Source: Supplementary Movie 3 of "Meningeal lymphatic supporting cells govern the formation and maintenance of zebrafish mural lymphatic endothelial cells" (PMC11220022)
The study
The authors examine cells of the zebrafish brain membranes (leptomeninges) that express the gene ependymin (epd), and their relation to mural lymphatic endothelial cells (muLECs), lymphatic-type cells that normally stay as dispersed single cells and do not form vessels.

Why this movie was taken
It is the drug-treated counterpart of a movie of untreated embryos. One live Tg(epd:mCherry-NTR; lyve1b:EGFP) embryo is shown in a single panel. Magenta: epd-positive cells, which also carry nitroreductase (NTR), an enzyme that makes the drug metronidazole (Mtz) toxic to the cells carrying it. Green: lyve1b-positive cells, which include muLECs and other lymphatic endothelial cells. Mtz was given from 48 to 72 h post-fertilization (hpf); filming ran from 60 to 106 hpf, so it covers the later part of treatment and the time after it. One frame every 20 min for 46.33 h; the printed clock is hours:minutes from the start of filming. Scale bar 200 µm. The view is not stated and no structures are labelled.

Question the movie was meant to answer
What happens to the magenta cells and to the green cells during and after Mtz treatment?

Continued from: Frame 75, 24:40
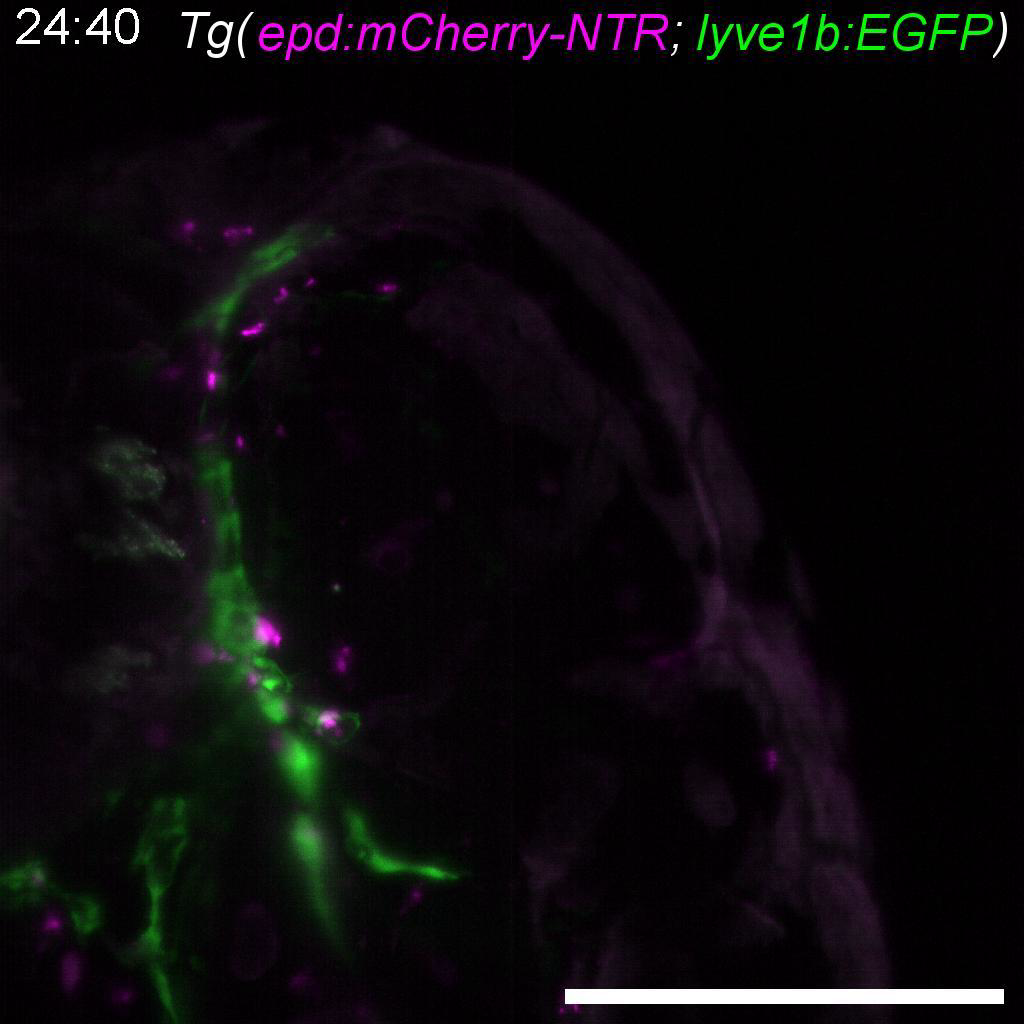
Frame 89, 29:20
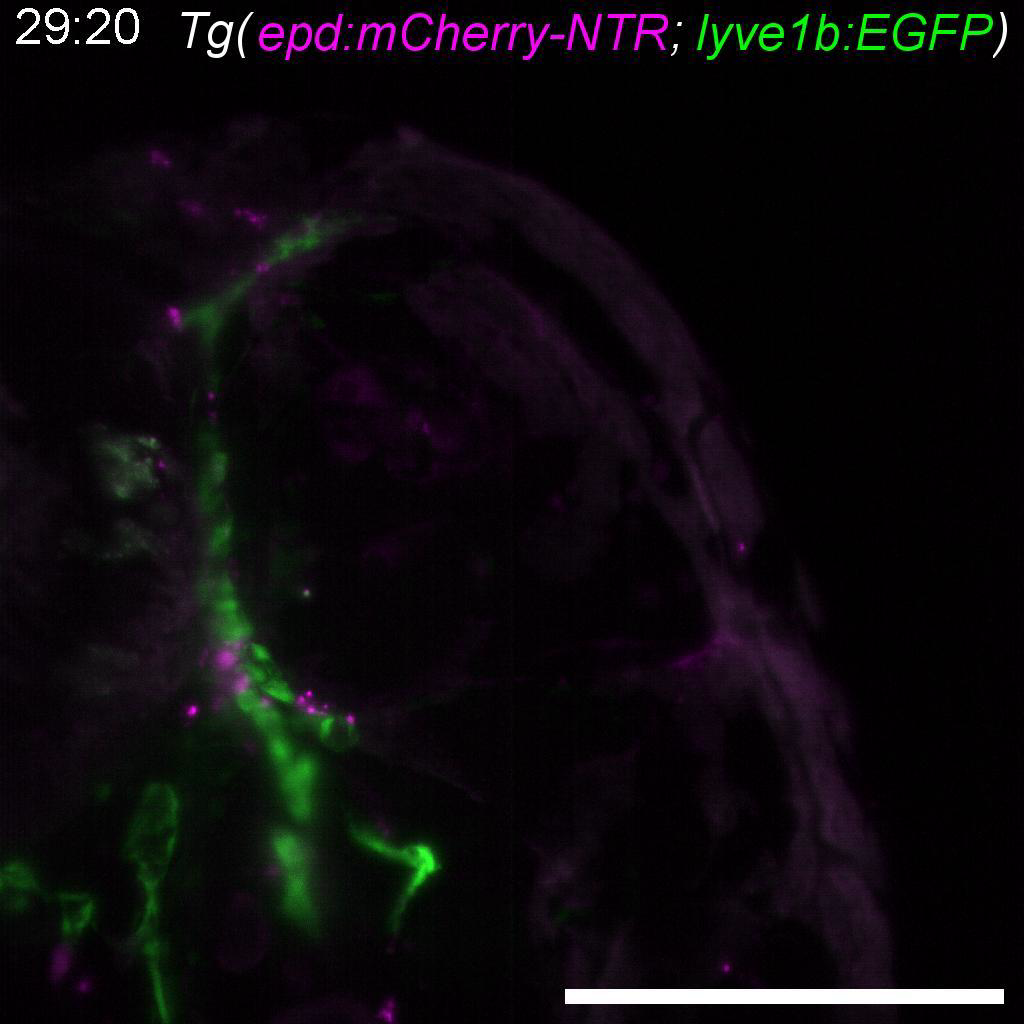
Epd-positive signal begins to return to the dome, about 14 to 17 h after treatment ended. Faint mCherry patches appear there around 26:00 and by 29:20 form a dim network with dark, rounded gaps that stays in place, unlike the roaming beads. This suggests survivors or new cells accumulating reporter, although a focus change could contribute. The border itself has no epd-cell layer.

The lyve1b-positive cells are alive and steering, but still not spreading over the dome. The sprouting tip cell changes direction: its outer end thickens from 25:20 and becomes angular, then a new process reaches about 35 µm away at a sharp angle while the old tip withdraws slightly, as when a leading cell's actin-driven front is repolarised. Lost epd cues could explain the turn, but so could normal searching. The cluster likewise sends out a fine spike around 26:20 and withdraws it within about an hour. The upper cell becomes forked, with one arm reaching back down toward the strip.

The ring-like cell probably neither engulfed the mCherry beads nor was dying: they move to its outer edge by 27:00, then string out along its stalk by 29:20, leaving the ring intact. A separate phagocyte crawling over it fits best. The large mCherry body beside the cluster stays put until 28:40, then gives way to dimmer patches on the cluster's other side.

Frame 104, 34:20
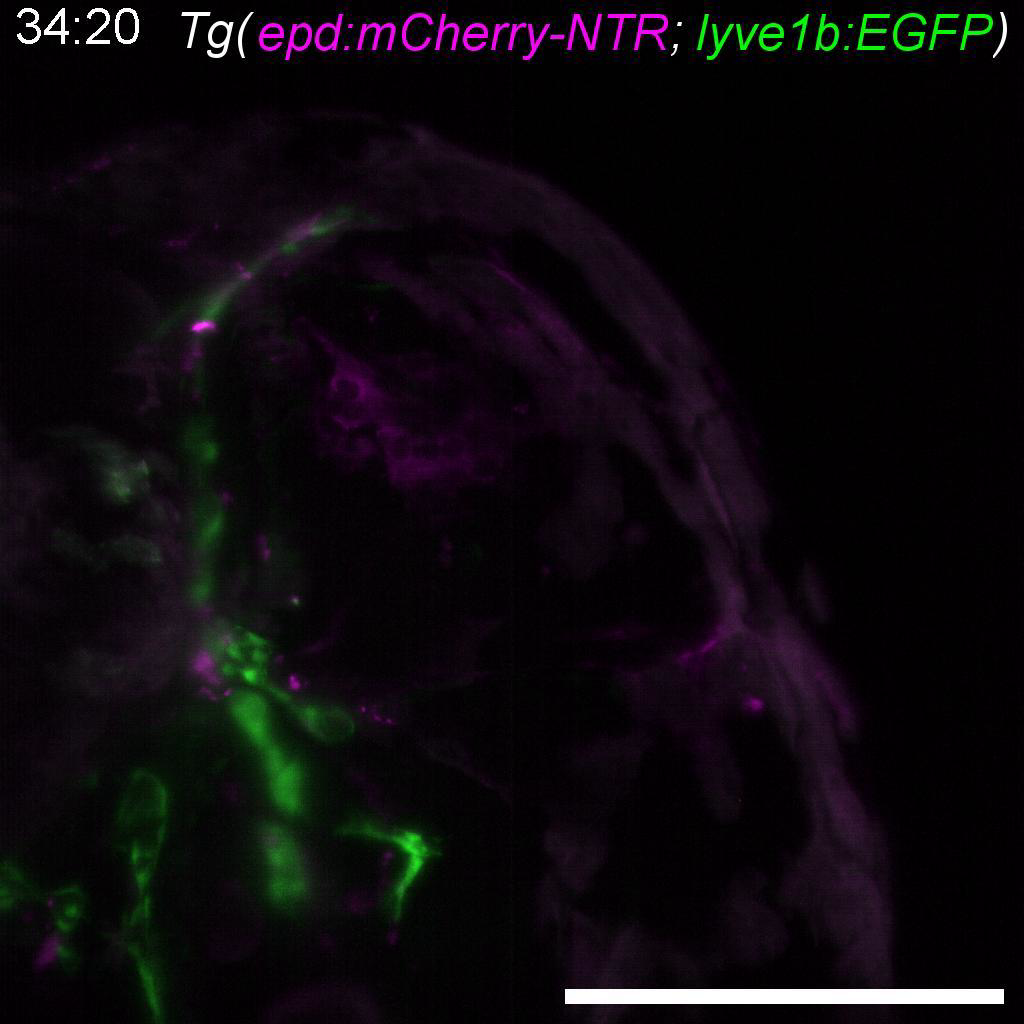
Epd-positive cells are returning on the dome, about 22 h after treatment ended. The dim mCherry network already present at 29:20 roughly doubles in brightness by 34:20, reaching some 80 µm across with curved, cell-like outlines. Brightening in place fits surviving or new cells switching on epd better than roaming phagocytes, though a focus change could contribute. A thin mCherry spur also marks the outer wall at the dome's rear edge, where untreated embryos carry an epd-positive band across the brain. A smooth mCherry film appears along the upper lyve1b-positive cell, but the bright short body there at 34:20 may be debris.

The lyve1b-positive cells persist without colonising the dome. Their upper strip thins into separate patches, and the cluster becomes a mottled mass distinct from the smooth lower segments, so no stable tube is evident. The angular tip cell keeps both arms but stops advancing.

The ring-like cell settles into a bulb on a clear stalk as the mCherry beads leave, some reaching about 20 µm beyond it by 34:20, supporting a separate, crawling phagocyte.

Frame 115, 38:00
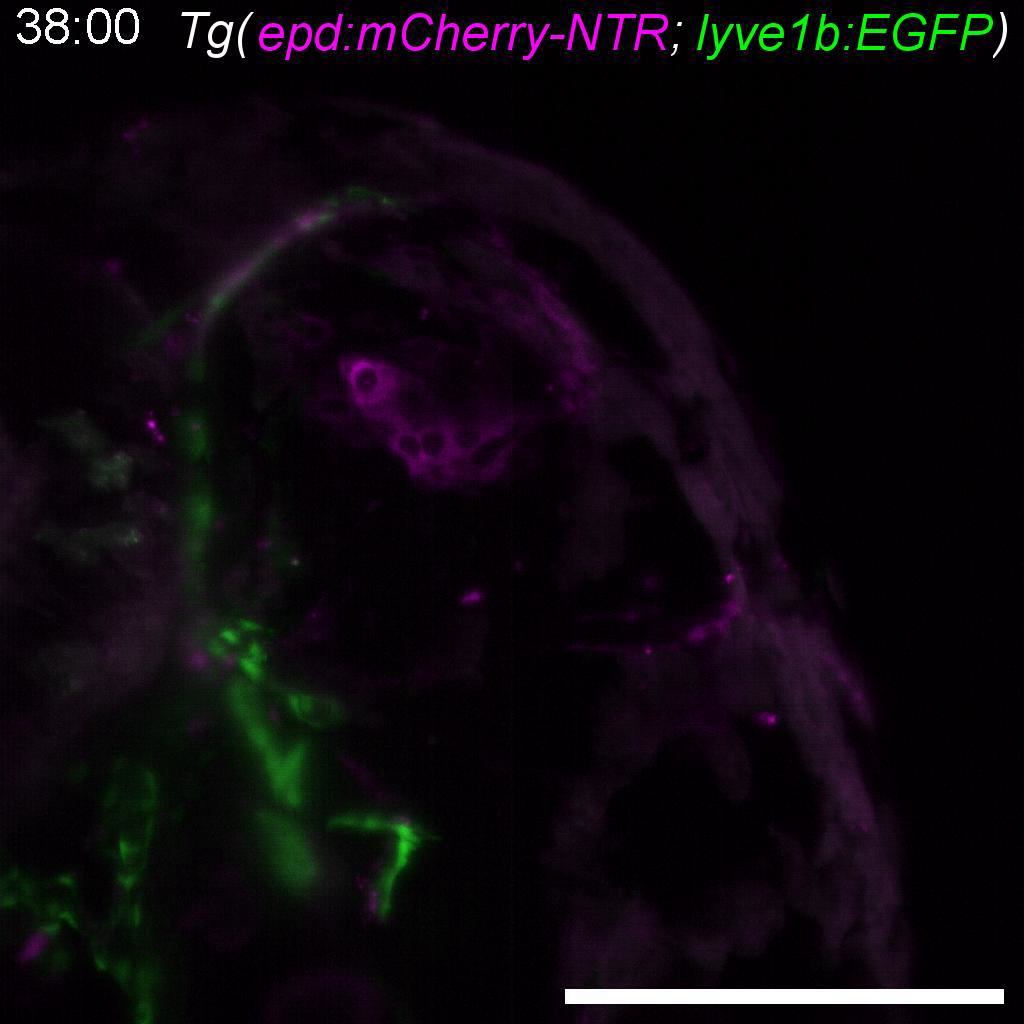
Epd-positive cells are now more convincingly re-establishing on the dome, about 26 h after treatment ended. The network stays in place while its outlines sharpen into rims around dark rounds about 10 µm wide, consistent with cytoplasmic mCherry surrounding unlabelled nuclei, though vacuoles or enclosed neighbouring cells could look similar. A second mesh appears toward the dome's outer wall from about 36:40. Slow brightening in place suggests regrowth of mCherry expression in survivors or newly differentiating cells, but I see no division to tell these apart, and focus may contribute.

The upper lyve1b-positive cells edge forward along the dome's upper rim. Their front, a paler, mottled body ahead of the bright segment, advances some 10 to 20 µm by 38:00, with the mCherry film just behind it. Movement beside returning epd signal fits local support but does not show it. The rest do not follow: the ring-like cell's stalk fades and its bulb shortens, the lower smooth segment is forked, and the angular tip cell stays put.

Phagocyte-like bodies remain mobile. The bright body on the upper border departs after 36:00, so it was probably carried debris, and another, if one cell, crosses about 90 µm onto the dome.

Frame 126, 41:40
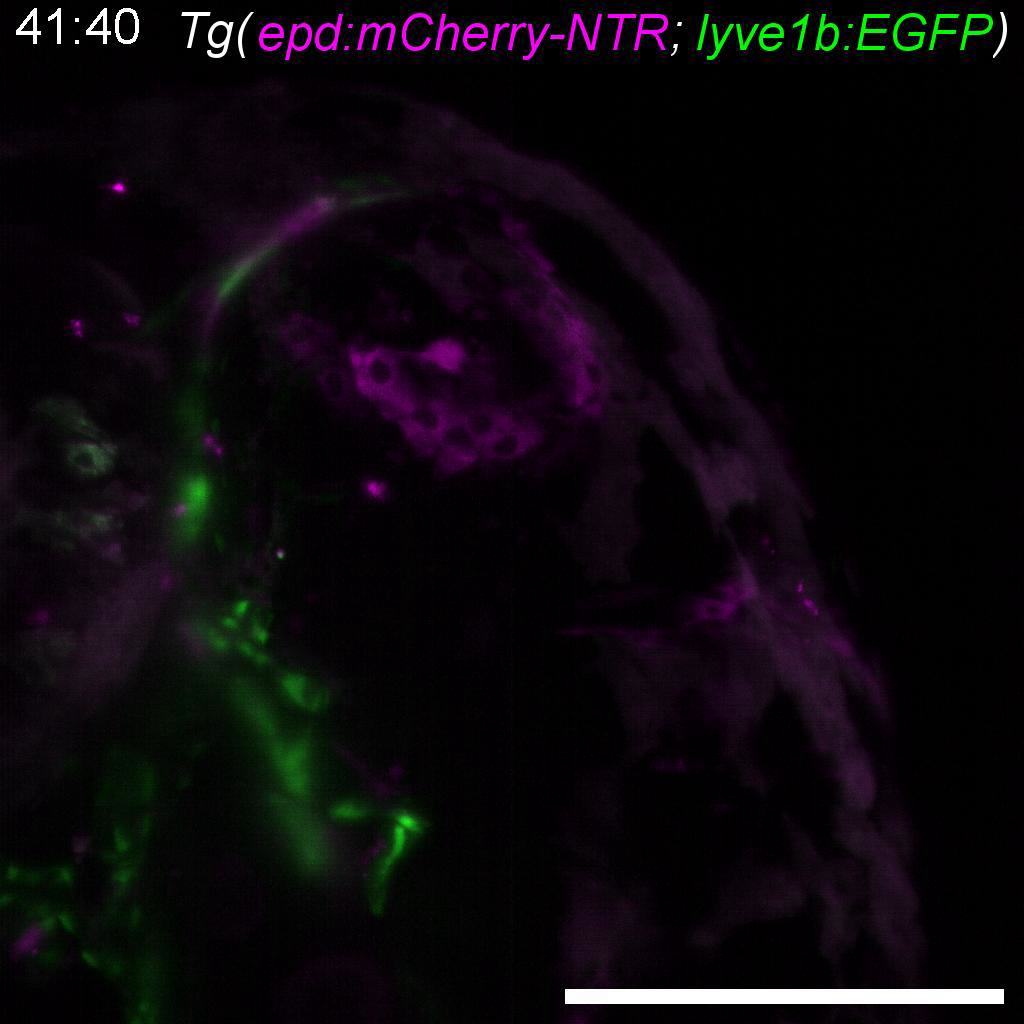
Epd-positive cells continue to return, about 30 h after treatment ended. mCherry fills in between the dark, nucleus-sized rounds of the patch on the dome, and the mesh near the dome's outer wall brightens too. Gradual gain in fixed places fits cells accumulating reporter, although focus may add to it. A smooth body about 20 µm wide differs: it appears beside the patch between 41:00 and 41:40, too abruptly for new expression alone, so it is probably a cell entering focus, rounding up or arriving.

Along the dome's upper rim, the leading lyve1b-positive cell comes away from the bright segment behind it. By about 40:20 to 41:40 it is a separate, mottled, tapering body with the mCherry film filling the gap. It looks like a single cell setting out, as muLECs do, though it has covered only a short stretch of the rim. Elsewhere these cells reorganise locally. A diffuse patch on the mid-border becomes a bright oval about 30 µm long by 40:00, as if a cell is rounding up or entering focus. The angular tip cell's inward arm thins to a weak link with a swollen end, and the bulb becomes more compact.

A mCherry body, if one throughout, moves toward the border, then turns back across the dome, covering about 50 µm between 40:20 and 41:00, as expected of a roaming phagocyte.

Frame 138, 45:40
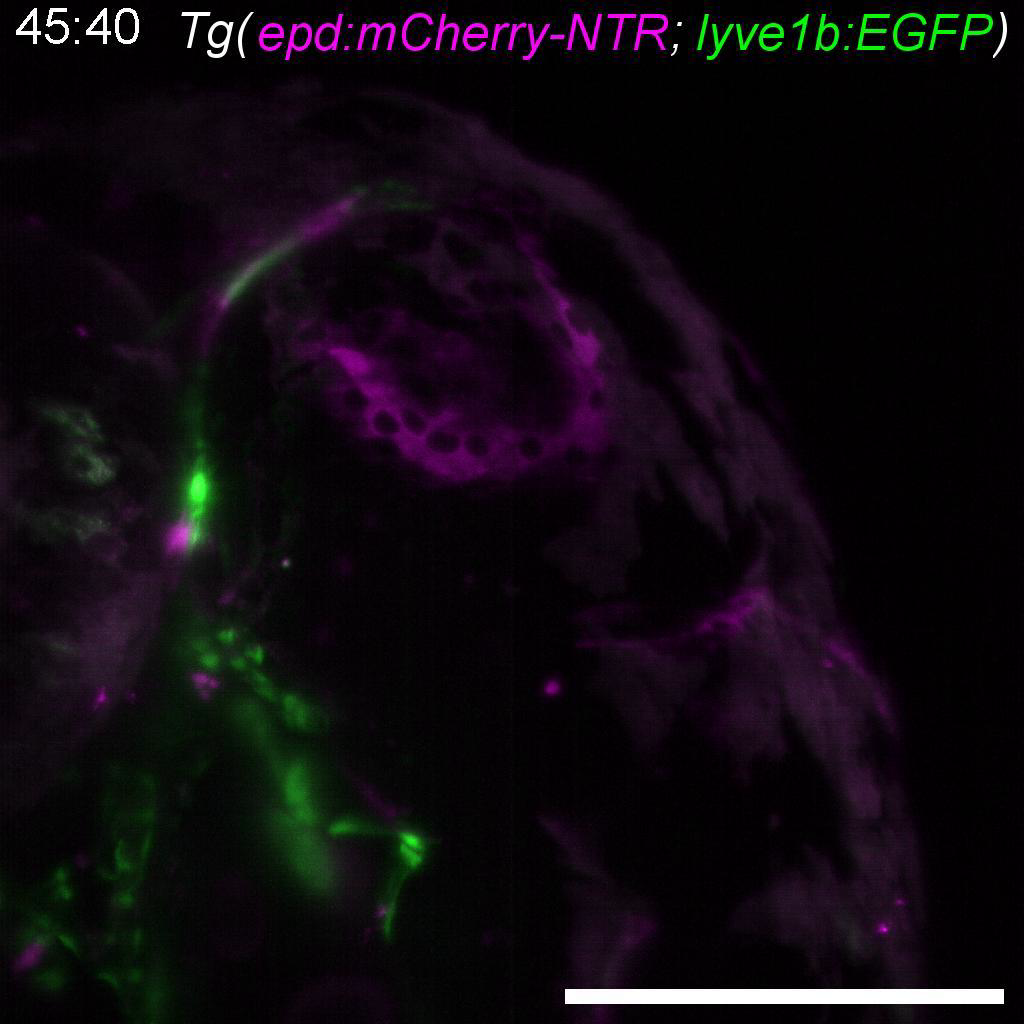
The returning epd-positive cells now look organised rather than merely brighter, about 34 h after treatment ended. The patch and the outer mesh join into a curved band some 120 µm across, with a row of evenly spaced, nucleus-sized dark rounds that supports a layer of cells in contact. Tissue growth or rotation through the focal plane could add to the arc. In an untreated embryo of the same line, epd-positive cells on the dome also outline nucleus-sized rounds and form a curved band there, so this is probably a partial return of the normal population. The smooth body beside the patch fades by 43:00, so it was not a stable addition.

On the dome's upper rim, the leading lyve1b-positive cell stretches about 15 µm farther by 43:40, then draws back slightly. The oval on the mid-border sharpens into a spindle with a bright core and segmented tail, arguing against lasting rounding up. A mCherry body abuts its lower end at 45:40, without clear uptake. The tip cell's inward arm is continuous again and its lower end reaches about 10 µm farther, partly because the whole cell shifts. Near the end of filming, apart from that one rim cell, these cells survive along the border without colonising the dome.

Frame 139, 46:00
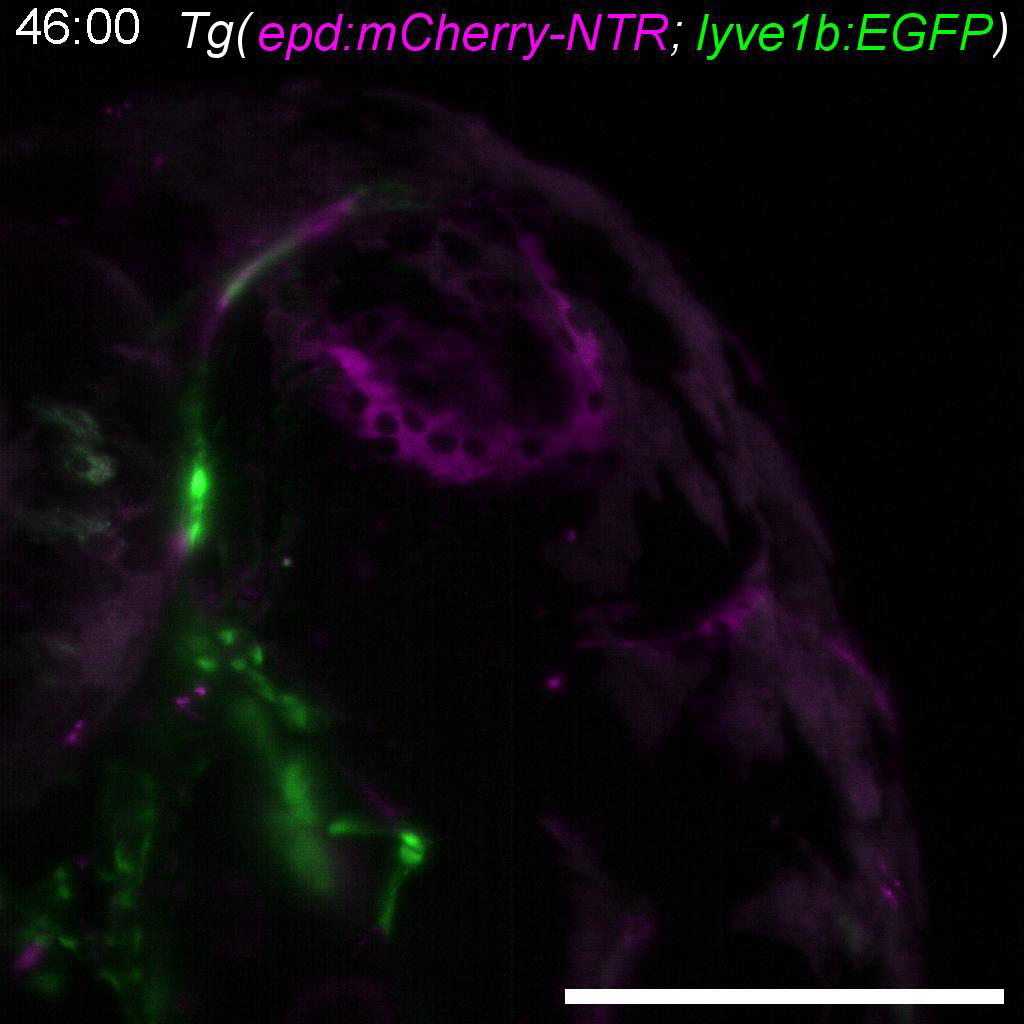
In the last 20 minutes the phagocyte-like bodies are the only part of the system that clearly moves. The mCherry body touching the lyve1b-positive spindle dims to a faint smudge in the same place, while the spindle stays put and gains no clear internal mCherry. It may be leaving or only slipping out of focus, but there is no sign of uptake by the spindle. The spindle's tail now has a distinct bright lower segment, perhaps just uncovered. Nearby, a compact mCherry bead group spreads into separate beads, and another pair, if the same body, shifts about 20 µm.

The compact epd-positive band keeps its shape and dark nucleus-sized rounds, so it is a stable tissue on this timescale. The angular tip cell keeps both arms, and the cell on the dome's upper rim holds its position.

At about 106 hpf, lyve1b-positive cells have outlived the early epd-positive layer, yet most remain along the border. In an untreated embryo filmed over the same hours, such cells had by now crossed the brain behind the dome, run along its rim and settled on it, so their failure to leave the border is abnormal. Lost epd-cell support would explain it, though the drug itself is not excluded here.

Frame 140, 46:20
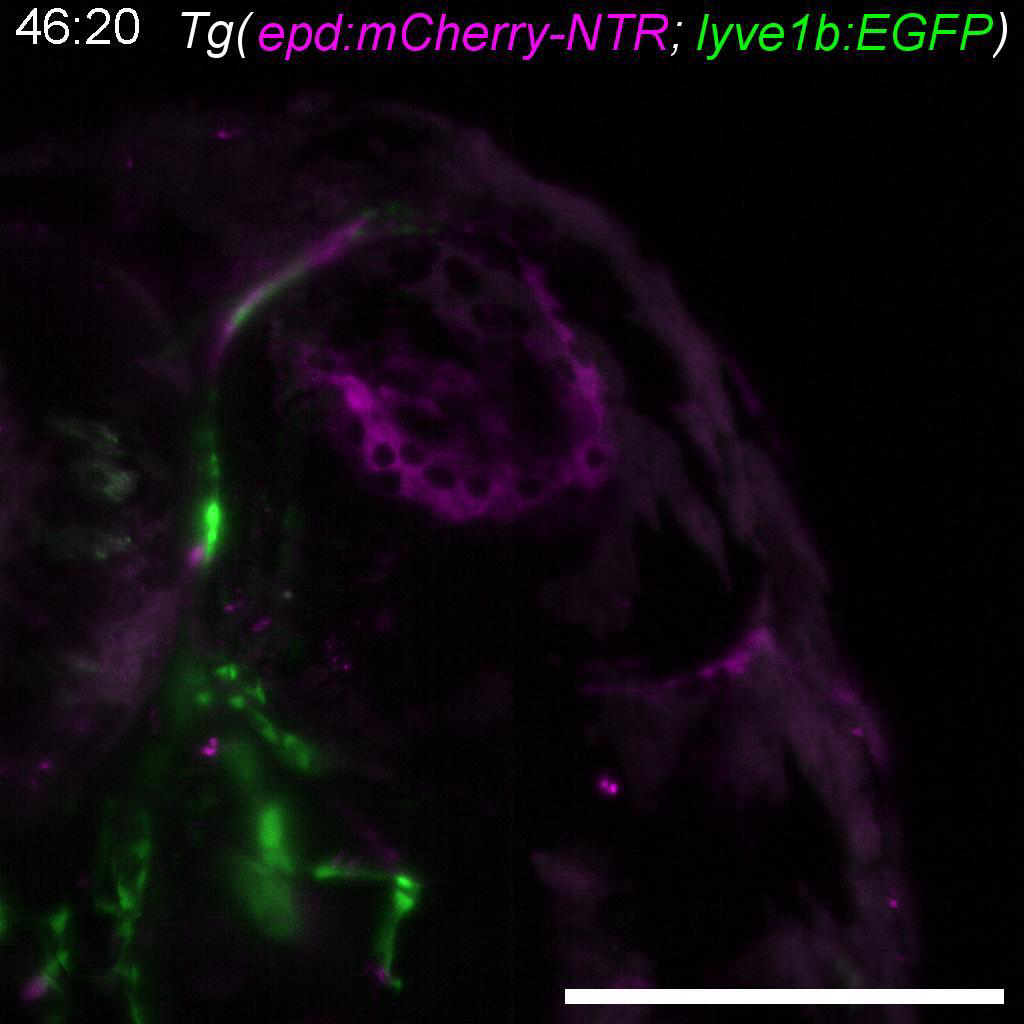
The embryo itself shifts by about 9 µm, carrying brain border and dome together, so most displacement here is not cell migration. Within that shift the compact epd-positive band keeps its row of dark, nucleus-sized rounds, as expected of a cohesive layer of cells.

Phagocyte-like bodies still move on their own. A paired mCherry body near the dome's rear edge, if the same one, travels about 45 µm beyond the tissue shift, roughly 2 µm/min and plausible for a macrophage or microglial cell. Beads beside the lyve1b-positive cluster regroup into a compact clump.

The lyve1b-positive tip cell keeps its angular shape, now with an mCherry speck at its lower end, which could be contact, uptake or overlap. A compact mCherry body is clear again at the spindle's lower end, so it lingers beside that cell.

The movie thus ends with lyve1b-positive cells alive along the border. Only one or a few have started along the dome's upper rim, and none crosses the brain behind the dome, the route that untreated cells take.

